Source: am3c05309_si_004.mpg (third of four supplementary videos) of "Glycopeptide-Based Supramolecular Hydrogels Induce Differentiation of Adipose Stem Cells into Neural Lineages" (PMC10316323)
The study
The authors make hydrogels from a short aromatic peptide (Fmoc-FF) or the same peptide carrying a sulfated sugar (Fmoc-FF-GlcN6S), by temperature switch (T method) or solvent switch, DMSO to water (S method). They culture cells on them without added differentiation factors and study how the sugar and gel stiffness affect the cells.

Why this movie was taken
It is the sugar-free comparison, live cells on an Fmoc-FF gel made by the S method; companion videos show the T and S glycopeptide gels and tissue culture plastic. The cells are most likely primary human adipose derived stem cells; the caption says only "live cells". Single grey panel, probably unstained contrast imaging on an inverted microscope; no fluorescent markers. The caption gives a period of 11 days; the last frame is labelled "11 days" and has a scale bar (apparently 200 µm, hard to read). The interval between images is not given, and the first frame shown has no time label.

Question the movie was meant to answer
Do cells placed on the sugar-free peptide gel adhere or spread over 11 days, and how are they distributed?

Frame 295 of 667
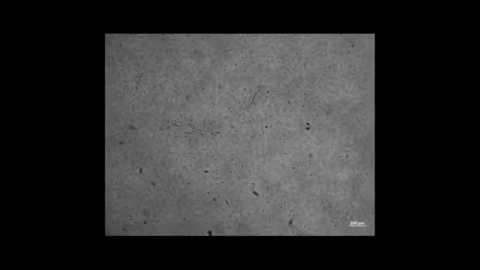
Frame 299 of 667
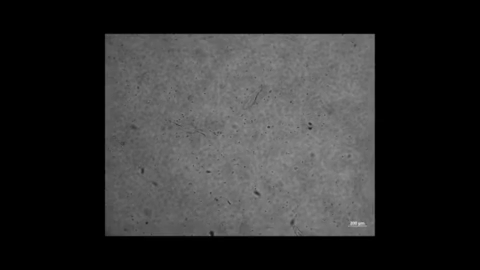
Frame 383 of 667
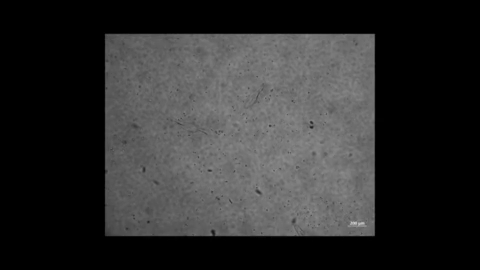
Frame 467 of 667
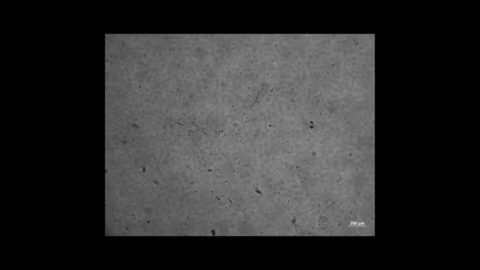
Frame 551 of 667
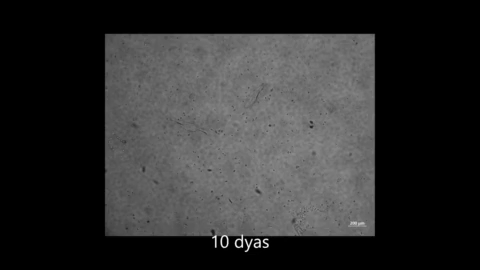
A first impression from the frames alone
A loose crowd persists for about three days, thinning and regrouping while its centre creeps across fixed neighbours. Seen: a group of separate dots is conspicuous on the side of the trailing-fibre clump away from the elongated clump (frames 343-362). It thins (381), regathers (457-467), crowds the fibre clump (514-552), scatters (609), and ends beside the elongated clump (647-667). If the bar is 200 µm, its centre shifts very roughly half a millimetre from frame 343 to 667, while single bodies nearby keep their places. The members stay as separate dots and never form a smooth spheroid. Established: one-way drift should disperse loose material, and cadherin-driven aggregates usually tighten. Inference: something keeps re-concentrating the group. Candidates are recirculating medium, motile microbes or protists, stem cells that do not spread, or a chemically driven (diffusio-osmotic) flow from gel releasing residual DMSO, ions or peptide. The chemical-flow idea is not considered in the notes and could hold particles together without contact. Identity and continuity of the group are not established.

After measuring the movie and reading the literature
Loose cell-sized dots pool and shift on gel
In one movie of a sugar-free peptide gel, a patch of separate cell-sized dots lasts for about three days and shifts by roughly half a millimetre while its contents keep changing, which looks like poorly attached cells or debris being moved about, although what moves them was not tested.

What was not tested comes first. No tracer beads, height map, viability dye or second-scale imaging exist for this movie, single dots could not be followed, and the one test of shared agitation failed: crowd turnover does not rise with the number of floating bodies (Spearman 0.18 and -0.21, neither significant). The cause is therefore inference.

The observation itself holds. In days 8-11 the densest group of transient dots sits in the same lower-right region in 162 of 163 frames, typically 11-13 dots against 3-4 at the next site. It thins and refills, with medians of 12, 8, 13, 16, 12 and 18 dots at successive periods and wide scatter, without a detectable period. Its centre moves about 45-49 px, roughly 0.5 mm, while the background registers to within 0.8 px. 

Members change faster than the patch. The residual pattern correlates 0.43-0.61 after one kept step and about zero after 40 frames, against about 0.95 for fixed areas. The change per step is partial: 43 of 60 late pairs still match better than chance. A denser crowd in days 1-3 is present in 111 of 111 frames and changes faster, with only 20 of 70 pairs beating chance.

Of three other movies, one, the T glycopeptide gel in days 1-3, shows comparable jostling of rounded cells (21 of 200 blocks). The S glycopeptide gel and plastic show none, but this test also misses the weak late crowd in the main movie.

My reading, at about 60%, is that loosely held or detached cells and debris are moved by the medium and collect in one region. Passing blurred bodies support moving medium (29 of 326 near a blob one step later; one episode at frames 605-613). The paper shows near-zero metabolic activity at days 3 and 9 and many dead cells at day 7. Against it, many cells were alive and some spread at day 2, and the T-gel example occurs where cells do attach. Crawling cells and motile contaminants remain possible. A chemical flow is unlikely, since medium was replaced before use, but is untested.

The nearest paper opened, PMC6679401, already shows flow pooling unattached cells at well scale. What is left is one small, multi-day example. A bead-seeded, cell-free gel would decide the driver.

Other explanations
1. Motile contaminants such as protists (about 10%). For: fast change within a lasting patch; the dot count rises loosely from about 8-12 to 15-18. Against: no sustained outgrowth in three days, antibiotic-antimycotic in the medium, most neighbours never move. Shape is unresolved, so not excluded. 
2. Living stem cells crawling or rocking within a loose group (about 15%). For: partial frame-to-frame memory in 43 of 60 pairs, some calcein-positive cells at day 9. Against: no tightening, no coherent direction found, metabolic activity near zero. 
3. Diffusio-osmotic or other chemical flow from the gel (about 4%). For: could hold bodies together without contact. Against: medium was replaced twice or more before use; a similar patch occurs on the T gel made without DMSO. Neither excludes ions or peptide; no tracer or rinsed-gel test exists. 
4. Fixed bodies at other depths revealed by focus change (about 4%). Against: neighbours keep correlation above 0.94. No z-stack. 
5. Compression or splices (about 4%). Compression blurs counts; the jump at 545 and settling at 295-303 are real edits or stage changes, but the patch is present on both sides of 545. The rest is unassigned.

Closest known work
PMC6679401 (opened, passages): the nearest. Moving a round vessel sets up secondary flow that pools floating cells, including mesenchymal cells, at the centre. Same: flow redistributes unattached cells. Different: whole-well scale at seeding. Left as new: only a record of one patch, a few hundred micrometres wide, persisting and drifting for days on a peptide gel. 
PMC6237340 (opened, passages): flow, convection and dish movement before attachment make uneven seeding. Different: end-point maps on ordinary surfaces. 
PMC10316323 (source, opened): poor cells on Fmoc-FF, no motion analysis. 
PMC5093767 (abstract only): light-driven diffusio-osmosis moving particles; needs a photosensitive surfactant. 
Seven searches found no report of such a patch; this is a limited search.

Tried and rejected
Crowd turnover against floater number: not significant and of opposite sign in the two parts; it does not support shared agitation. Common direction by patch matching: too few confident patches (0-3 frames) to judge, so coherent flow is untested rather than excluded. My earlier statement that members reshuffle almost completely was too strong: 43 of 60 late pairs keep a partial match. Period: none found. Block test for controls: misses the weak days 8-11 crowd, so its negatives are limited to strong crowds. Stage shift as the cause of drift: rejected, at most 0.8 px. Single-dot tracking was not feasible.

